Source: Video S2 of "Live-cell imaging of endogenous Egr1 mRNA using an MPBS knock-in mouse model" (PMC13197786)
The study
The authors made a knock-in mouse whose endogenous Egr1 mRNA carries 12 pairs of MS2 and PP7 stem-loops in its 3′UTR. They derived immortalised mouse embryonic fibroblasts (MEFs) and use GFP-tagged coat proteins to follow Egr1 transcription and single mRNAs in living cells.

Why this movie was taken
It accompanies the measurement of activity at individual Egr1 transcription sites. It shows an Egr1-MPBS MEF expressing MCP-GFP, which binds the MS2 loops, serum-starved overnight and then given 15% serum; imaging started immediately after serum addition. Single greyscale GFP panel, wide-field, 150× objective. Tagged RNA appears as a local spot; unbound MCP-GFP gives diffuse background. Z-stacks (0.5 µm steps) were taken every 90 s, 50 time points; whether the movie is a projection is not stated. The printed clock (apparently min:s) runs from 00:00 to 67:30 in the last usable frame; playback 360× real time. Scale bar 10 µm.

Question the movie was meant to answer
After serum is added, does a signal from Egr1 transcription appear, where and when, and how does its brightness behave over time?

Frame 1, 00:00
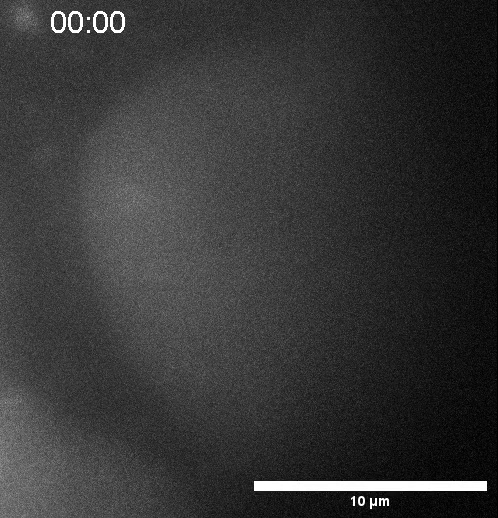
This fibroblast has been starved of growth factors overnight and is about to meet, or has only just met, serum, the stimulus that normally switches on the immediate-early gene Egr1. In other MEFs, ERK signalling acts through Elk-1 type cofactors bound with SRF at Egr1 to recruit polymerase (PMC5364370, with a phorbol ester rather than serum). These factors are already present, so transcription can begin within minutes without new protein synthesis, and it often fades again within an hour or so.

Each tagged transcript carries MS2 loops that bind MCP-GFP. Because the loops lie in the 3′UTR, a nascent RNA lights up only when polymerase nears the end of this short gene. Several such RNAs held at one allele should make a bright nuclear spot, whose intensity follows the balance between RNA synthesis and release.

At time zero the gene appears silent, or below detection: the large, oval nucleus holds only diffuse MCP-GFP, and its faintly brighter patch near one edge is too broad to call a transcription site. The nucleus stands out from dimmer cytoplasm, probably because the coat protein is drawn in by a nuclear localisation signal. The brighter mass beside it is probably a neighbouring cell's nucleus, while the blurred spot outside the nucleus cannot be an Egr1 locus of this nucleus and remains unidentified.

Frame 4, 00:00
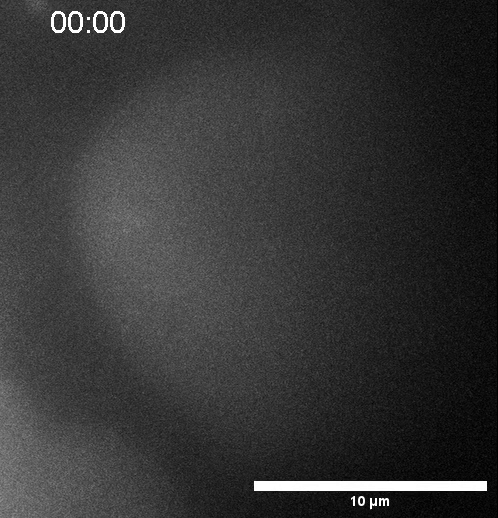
The Egr1 alleles still show no convincing transcription site, so the gene remains silent or below detection. MCP-GFP stays diffuse through the nucleus, and the slightly brighter patch about 2 µm inside its edge persists without sharpening or steadily brightening. A weak, out-of-focus allele could hide there, but thicker nucleoplasm or uneven background would explain it equally well.

Successive images differ, yet the printed clock stays at 00:00. They are probably a baseline taken before serum: the paper reports imaging before and after stimulation, and its companion movie, which ends at the same time, has only one 00:00 image. A silent gene would then simply be the starved state. If serum is already present, a short lag is still expected, because polymerase must be recruited and then transcribe through to the 3′UTR loops before MCP-GFP can bind.

The nucleus shifts slightly, probably through cell movement or stage drift. The blurred body outside it moves farther away and largely leaves view, and a fainter one nearby disappears; cytoplasmic vesicles or GFP aggregates are possible explanations, but neither body reports transcription in this nucleus.

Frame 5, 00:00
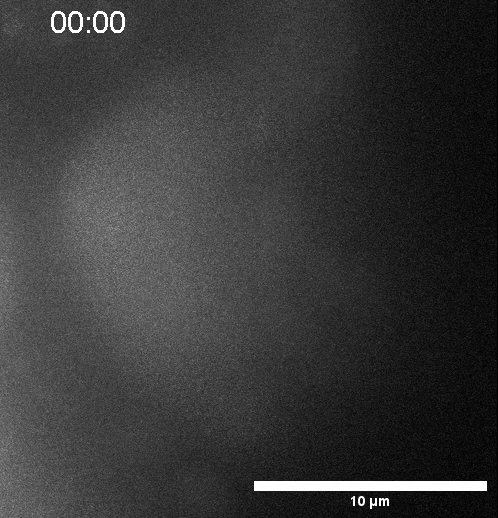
No Egr1 allele has yet gathered enough nascent RNA to show as a spot. MCP-GFP remains spread through the nucleus, and its brighter side has broadened rather than condensed into a point, although weak or out-of-focus transcription is still possible.

The nucleus has shifted about 0.5 µm toward its neighbour and its border has softened, while the neighbour's signal now reaches farther alongside it. Both cells blur together, so this is probably a focus and position disturbance rather than spreading or contraction of one cell. Addition of serum could cause it: the companion movie's only 00:00 image is also out of focus. The neighbour's signal is less securely a nucleus in this blurred view, and could include thick cytoplasm.

The clock still reads 00:00. If serum arrives here, the preceding images show this nucleus spot-free before stimulation, which makes them its own baseline.

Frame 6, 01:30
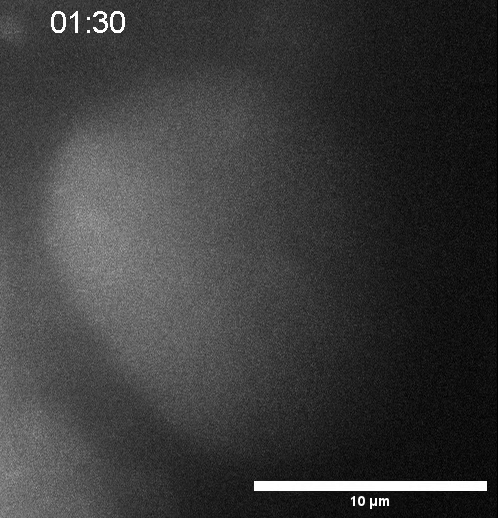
No Egr1 allele shows a transcription site yet, so any serum signalling under way has not yet produced a detectable cluster of loop-bearing RNA. MCP-GFP looks brighter along the side of the nucleus facing its neighbour, but the rise spans several micrometres and, apart from a trace of the faint patch present since the first images, grades into the nucleoplasm, unlike RNA held at one gene.

The nuclear border has sharpened, and a darker gap again separates it from the neighbour's compact signal. Because contrast recovers in both cells within one interval, a return toward focus explains this better than new import of coat protein. It also makes the earlier softening more likely a focus change than cell spreading, and makes a neighbouring nucleus plausible again.

A silent gene at 1.5 minutes would be unsurprising: in other fibroblasts ERK activation takes a few minutes, and polymerase must then cross several kilobases to reach the loops. The clock has now started to advance just after the blurred image, which fits serum being added there; if instead every repeated 00:00 image came after serum, exposure is already several minutes longer.

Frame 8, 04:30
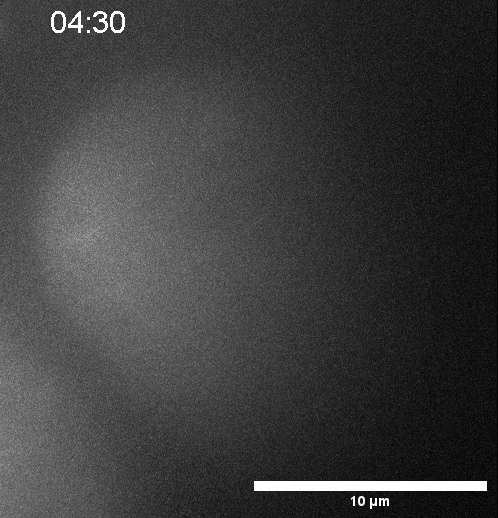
No Egr1 allele has yet produced detectable nascent RNA. Within the brighter side facing the neighbour, a faint patch roughly 1-1.5 µm across is distinct at 03:00 and 04:30, about 1.5-2 µm inside the border, and it moves with the nucleus. RNA tethered to a gene would do this, but the same patch was already there in the first images, and its excess over the surrounding MCP-GFP has stayed at about one eighth. A feature that predates any plausible serum response and does not grow is probably a thicker region or local pool of unbound coat protein, rather than an allele switching on.

The gene therefore remains silent, or below detection, 4.5 minutes into the printed clock. That is still compatible with a prompt response, since signalling, polymerase recruitment and transcription through to the 3′UTR loops must all come first.

The neighbour's signal extends farther along the nucleus and the gap between them blurs. Cell movement may contribute, but the softened borders also suggest defocus, which would dim a weak transcription site.

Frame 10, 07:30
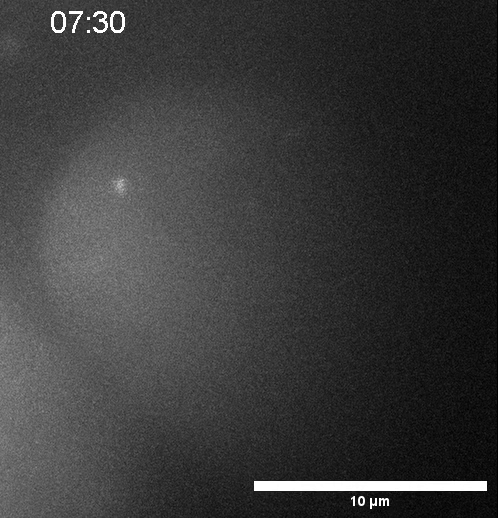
One Egr1 allele now appears to be switched on. A compact MCP-GFP spot, faint and under 1 µm wide, emerges inside the nucleus at 06:00 and is clearly brighter and larger by 07:30. The spot stays at much the same depth in the nucleus, as expected for loop-bearing RNAs held at a chromatin-bound gene; a freely diffusing mRNA would be unlikely to stay put across images 90 s apart.

The brightening probably means that polymerases are reaching the 3′UTR faster than finished transcripts leave, although the allele coming into better focus could contribute. An onset within minutes fits a gene driven by factors already in place; the lag is about 6 minutes if the clock starts at serum addition.

The site lies about 3.5 µm from the earlier patch, so that patch was not this allele's precursor. The patch stays faint and diffuse, making it probably background. By 07:30 two much weaker compact traces also stand just above noise, about 5.5 and 7.5 µm from the bright spot. They may be further tagged alleles beginning to fire, though single faint detections could also be released RNA.

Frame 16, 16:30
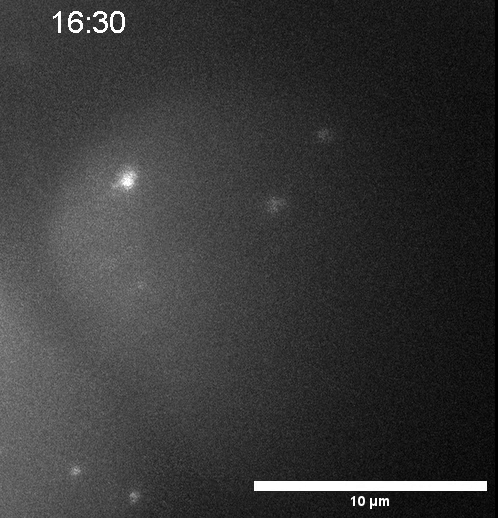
The strongest Egr1 allele ramps up its output, and other loci join it. Its MCP-GFP spot brightens and enlarges steadily from 07:30 to 15:00, nearly fourfold in total signal, and is still intense at 16:30, so loop-bearing RNA is accumulating there faster than it leaves. This sustained rise makes a simple focus change unlikely.

The site elongates by 12:00, then resolves into two lobes under 1 µm apart at 13:30 and 15:00 before becoming compact again. Replicated sister alleles, two neighbouring alleles or released RNA lingering nearby could explain this.

Two weaker sites, secure from 09:00, persist 5.5-9 µm away where the 07:30 traces were, so those were alleles starting to fire. They probably lie in the same nucleus, which is about 17 µm across, although its far border is unclear. Illumination falls off toward them, so part of their weakness is optical. More than two sites fit extra gene copies: the paper finds up to four per nucleus, and cultured MEFs often become tetraploid (PMC13147676).

Two further spots appear near the neighbour's edge, at about 10:30-12:00 and 15:00, perhaps its own alleles responding later. A tiny new nuclear spot at 16:30 could be a released mRNA.

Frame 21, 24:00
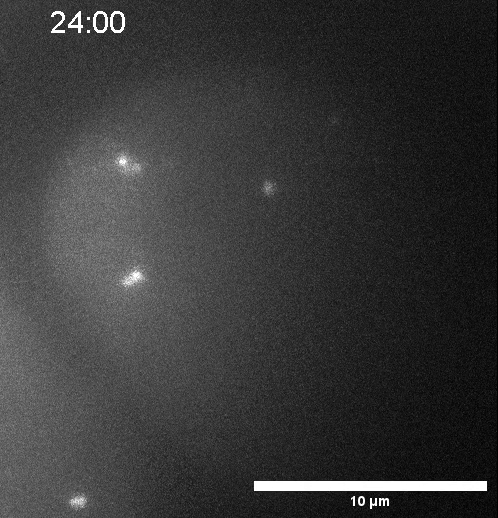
The Egr1 loci now behave independently: one switches on late while others weaken. The tiny spot at 16:30 stays in place and brightens to rival the first site by 24:00, so it is a transcription site, not the released mRNA I suggested. Polymerases began reaching its loops roughly 10 minutes after the first site's. Because these loci probably share one nucleus and the same serum signal, the delay probably reflects local chance steps such as promoter opening or polymerase recruitment.

The first site stays strong until about 21:00, then dims into two unequal lobes, suggesting that RNA release is beginning to outpace synthesis. The farthest site nearly vanishes, while the one beside it persists and tightens. These opposite changes argue against bleaching or uniform defocus alone.

Several sites stretch or split in different directions, which favours paired sister alleles over whole-cell motion, though spreading RNA remains possible. Both spots near the neighbour brighten by 18:00; one then drifts out of view, while the other stays bright, supporting a response in that cell too.

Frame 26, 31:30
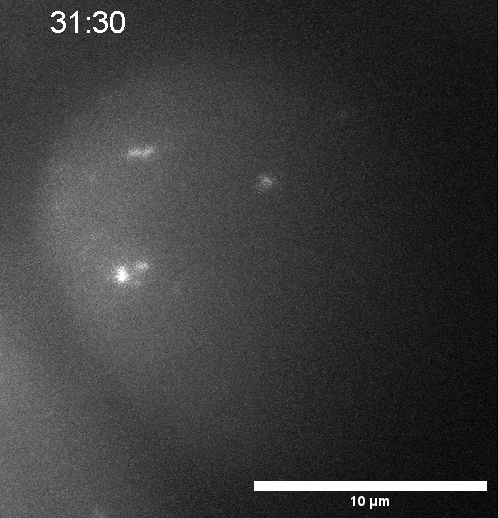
The Egr1 loci now follow opposite courses: the first to switch on loses nascent RNA while the late starter climbs to its peak. The first site's two lobes are similarly bright at 25:30, then its total signal falls by nearly half to 30:00 and levels off at 31:30 as a short bar. RNA release has probably outpaced synthesis there as initiation slows. The late-starting site gains about 40% between 24:00 and its maximum at 31:30, so the nucleus is not shutting down as a whole, and uniform bleaching cannot explain the difference.

The late site resolves into two lobes by 25:30, which move to just over 1 µm apart at 27:00 and stay distinct. One then dims while the other remains bright, as expected for two separately firing gene copies; released RNA should disperse. Replicated sister alleles fit, and in human cells sister chromatids already separate widely before mitosis (PMC10425840), but starvation usually favours the unreplicated G0/G1 state, so neighbouring extra copies or incomplete arrest remain possible.

The middle site brightens to 27:00 and blurs briefly at 30:00, while the farthest is barely detectable. The neighbour's site dims and breaks into several specks at 25:30, is bright again by 30:00, and is then cut off by the edge of view.

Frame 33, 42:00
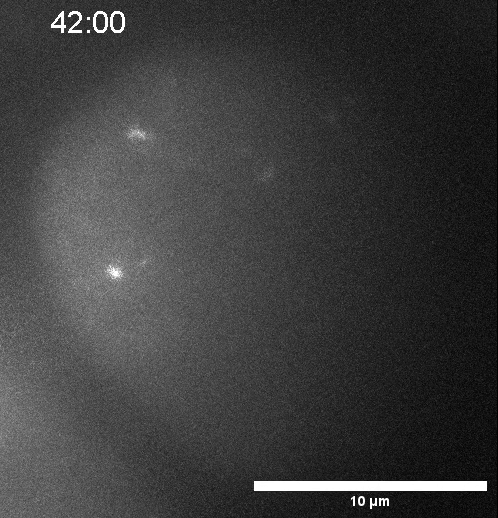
Egr1 shutdown now begins at the late locus too, but unevenly: one gene copy holds a strong output while its partner and the middle site fade. The late locus has lost about half its total signal by 40:30, mostly from one side: one lobe stays compact and bright through 42:00, so polymerases are probably still initiating there. The other lobe turns patchy from 33:00 and shrinks to a speck about 1.5 µm away by 39:00, barely visible at 42:00. A separately firing copy switching off fits, but its diffuse break-up keeps released RNA possible. Tiny spots also flank the bright lobe at 39:00 and are gone by 42:00; these may be departing mRNAs.

The first site does not decline steadily: it regains about half of its 31:30 signal by 36:00, its lobes remain separable at 40:30, and they merge into a dimmer patch at 42:00. Renewed firing could sustain it, though focus or lobe rotation may contribute. Its persistent paired shape supports two closely linked gene copies.

The middle site is tight at 36:00 but very faint by 40:30; the farthest remains near detection limit.

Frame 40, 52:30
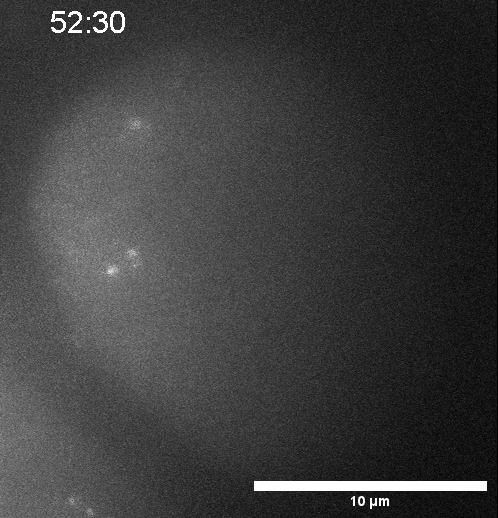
The late-starting Egr1 locus keeps firing, but its output shifts between two copies. The dominant lobe loses about half of its nascent RNA between 42:00 and 45:00 and then holds at that lower level. Its partner, a speck at 42:00, recovers gradually from 45:00, is a compact spot by 48:00 and reaches about 70% of the dominant lobe at 51:00-52:30. I was too quick to read that copy as switching off: it probably paused, then fired a new burst. Its rise over several images, just over 1 µm from the other lobe, favours a second gene copy over released RNA, although refocusing may contribute. A small speck beside it at 52:30 could be a departing mRNA.

Elsewhere, shutdown advances. The first site separates into two lobes at 43:30, loses about 40% of its signal by 45:00, and persists as a dim, mostly compact spot that is a faint patch by 52:30. Because both loci drop together at 45:00, a small focus shift may contribute to that step. The middle and farthest sites fall below reliable detection.

The neighbour's locus re-enters view at 43:30 and again at 52:30, now as two spots about 0.9 µm apart. Paired sites in both cells fit replicated sister alleles, though linked extra copies remain possible.

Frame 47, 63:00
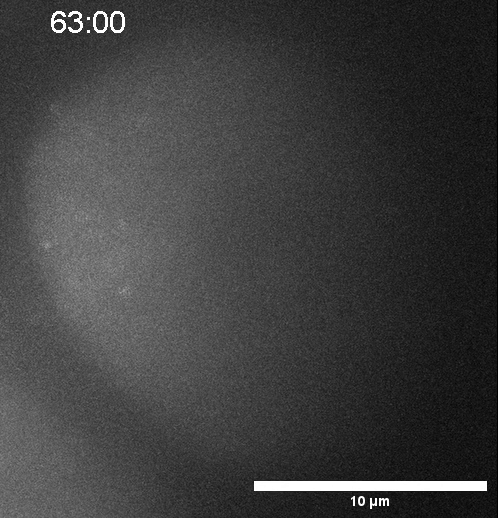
The last strongly active Egr1 locus now shuts down, ending most visible output in this nucleus about an hour into the movie's clock. At the late-starting locus, the dominant copy brightens briefly at 54:00, still holds a compact spot at 57:00, and has collapsed by 60:00. Its partner fades sooner, so the burst I inferred there was short, although a trace remains at its place to about 61:30. The first site tightens, briefly shows two weak lobes at 55:30, then falls below detection by 63:00. The sites vanish while the nuclear MCP-GFP around them and the nuclear border persist, so bleaching, which should dim both, or gross defocus is unlikely to explain the loss. Initiation has probably stopped while the remaining nascent RNAs are released; in other fibroblasts, fading ERK activity and feedback repressors end this response.

Tiny specks come and go around the sites from 54:00, and one lies just inside the nuclear edge at 63:00. Another is found about 1-2.5 µm from the late locus in every image from 57:00, shifting no more than about 0.8 µm each time. Released mRNAs are likely for the transient specks, but 90 s sampling cannot prove paths or show export; the lingering one could be retained RNA or residual transcription. The neighbour's paired sites leave view after 54:00, so its shutdown is unreadable.

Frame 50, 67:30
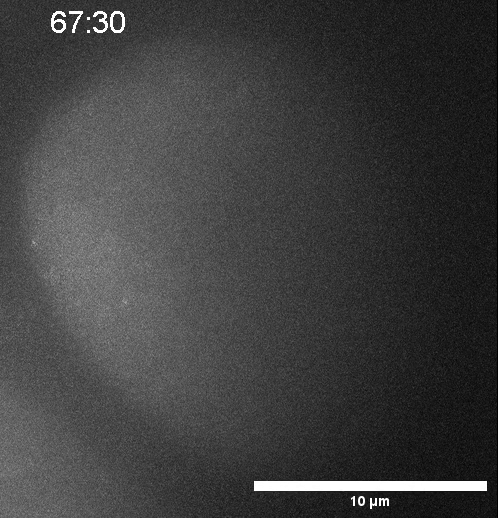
Egr1 stays shut down: no bright transcription site returns by 67:30, although MCP-GFP still fills the nucleus and could report renewed firing. The serum response here is therefore a pulse, visible from about 06:00 to 60:00, with each locus starting and stopping on its own schedule.

Two faint, tiny specks remain recognisable through all four time points, one just inside the nuclear border and one deeper, though the deeper one nearly disappears at 66:00. Their spacing wavers between roughly 3.8 and 4.7 µm without steady drift. Freely diffusing mRNAs should scatter far within 90 s, so such confinement makes retained RNA or weak residual transcription at least as plausible as released, mobile mRNA. Replacement by different RNAs between images cannot be excluded.

The peripheral speck moves from about 0.7 µm inside the border at 63:00 to within about 0.3 µm by 64:30 and stays there, but no crossing is visible. An mRNA pausing near a nuclear pore is only a guess. The neighbour shows no site in the part still in view.

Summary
Serum reaches a starved fibroblast whose Egr1 RNA carries MS2 loops. In other MEFs, ERK signalling acts through SRF and its Elk-1 type cofactors at Egr1 (PMC5364370), so transcription can start quickly. MCP-GFP binds nascent RNAs gathered at a gene copy, and the spot's brightness follows the balance between synthesis and release.

The nucleus shows no convincing site until 06:00, when a compact spot appears, brightening nearly fourfold from 07:30 to 15:00. Two weaker sites leave traces at 07:30 and are secure from 09:00, probably in the same nucleus. A fourth locus starts around 16:30, rivals the first by 24:00 and peaks near 31:30, while the first dims after about 21:00 to a low at 30:00. The first site regains about half its signal by 36:00, then fades. One copy at the late locus stays strong at 42:00; its partner fires again from about 45:00 to 52:30. By 60:00 the last strong site has collapsed, and only two faint specks remain at 67:30. Initiation has probably stopped; the sites vanish while MCP-GFP still fills the nucleus, so loss of reporter is an unlikely cause.

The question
Yes: Egr1 transcription signal appears after serum, at fixed nuclear loci, as a pulse visible from about 06:00 to 60:00. Compare the spot-free 00:00 and 01:30 frames with 16:30 (first site strong), 31:30 (late locus at its peak), 42:00 (one late copy dominant) and 67:30 (bright sites gone). Brightness rises over minutes, fluctuates, and falls on a different schedule at each locus.

The movie answers where and how clearly for this nucleus. The lag is probably about 6 minutes: the repeated 00:00 images are most likely a pre-serum baseline, since the companion movie has just one, but if they followed serum they would add several minutes. Brightness is relative only: the strongest sites saturate, illumination falls off across the nucleus, and a steadily rising dark background suggests the display was rescaled. Without an unstimulated control over the same hour, serum causation rests on timing. One nucleus cannot show typical behaviour: the companion nucleus still has bright sites at 67:30, and this neighbour's shutdown is unseen.

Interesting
1. *Four loci, paired lobes.* Four loci probably share one nucleus, matching the paper's maximum of four sites, and would fit a tetraploid cell, a common state in cultured MEFs (PMC13147676). Several split into two spots about 1 µm apart, whereas the companion nucleus shows four mostly single sites. I am fairly confident of the pairing, and think replicated sister alleles the likeliest cause, but linked extra copies remain possible. Egr1 DNA FISH with chromosome counts and a replication marker would test it.

2. *Independent firing.* One locus starts about 10 minutes after the first and peaks as the first is waning, and a faded copy returns by 48:00. Local promoter opening or polymerase recruitment may set the timing within a shared signal. I am confident the timing differs, moderately that bursting explains it. An ERK reporter imaged with full z-stacks in many cells would separate signalling, focus and local chance.

3. *Lingering specks.* Two specks stay recognisable from 63:00 to 67:30, 3.8-4.7 µm apart, one near the nuclear border; a speck near the deeper one's place can be found in every image from 57:00. They could be retained RNA, since the paper's tracking includes stationary and corralled motion, or weak transcription; confidence is low. Subsecond tracking, a transcription inhibitor, and intron-exon smFISH with a nuclear-pore marker would distinguish these.

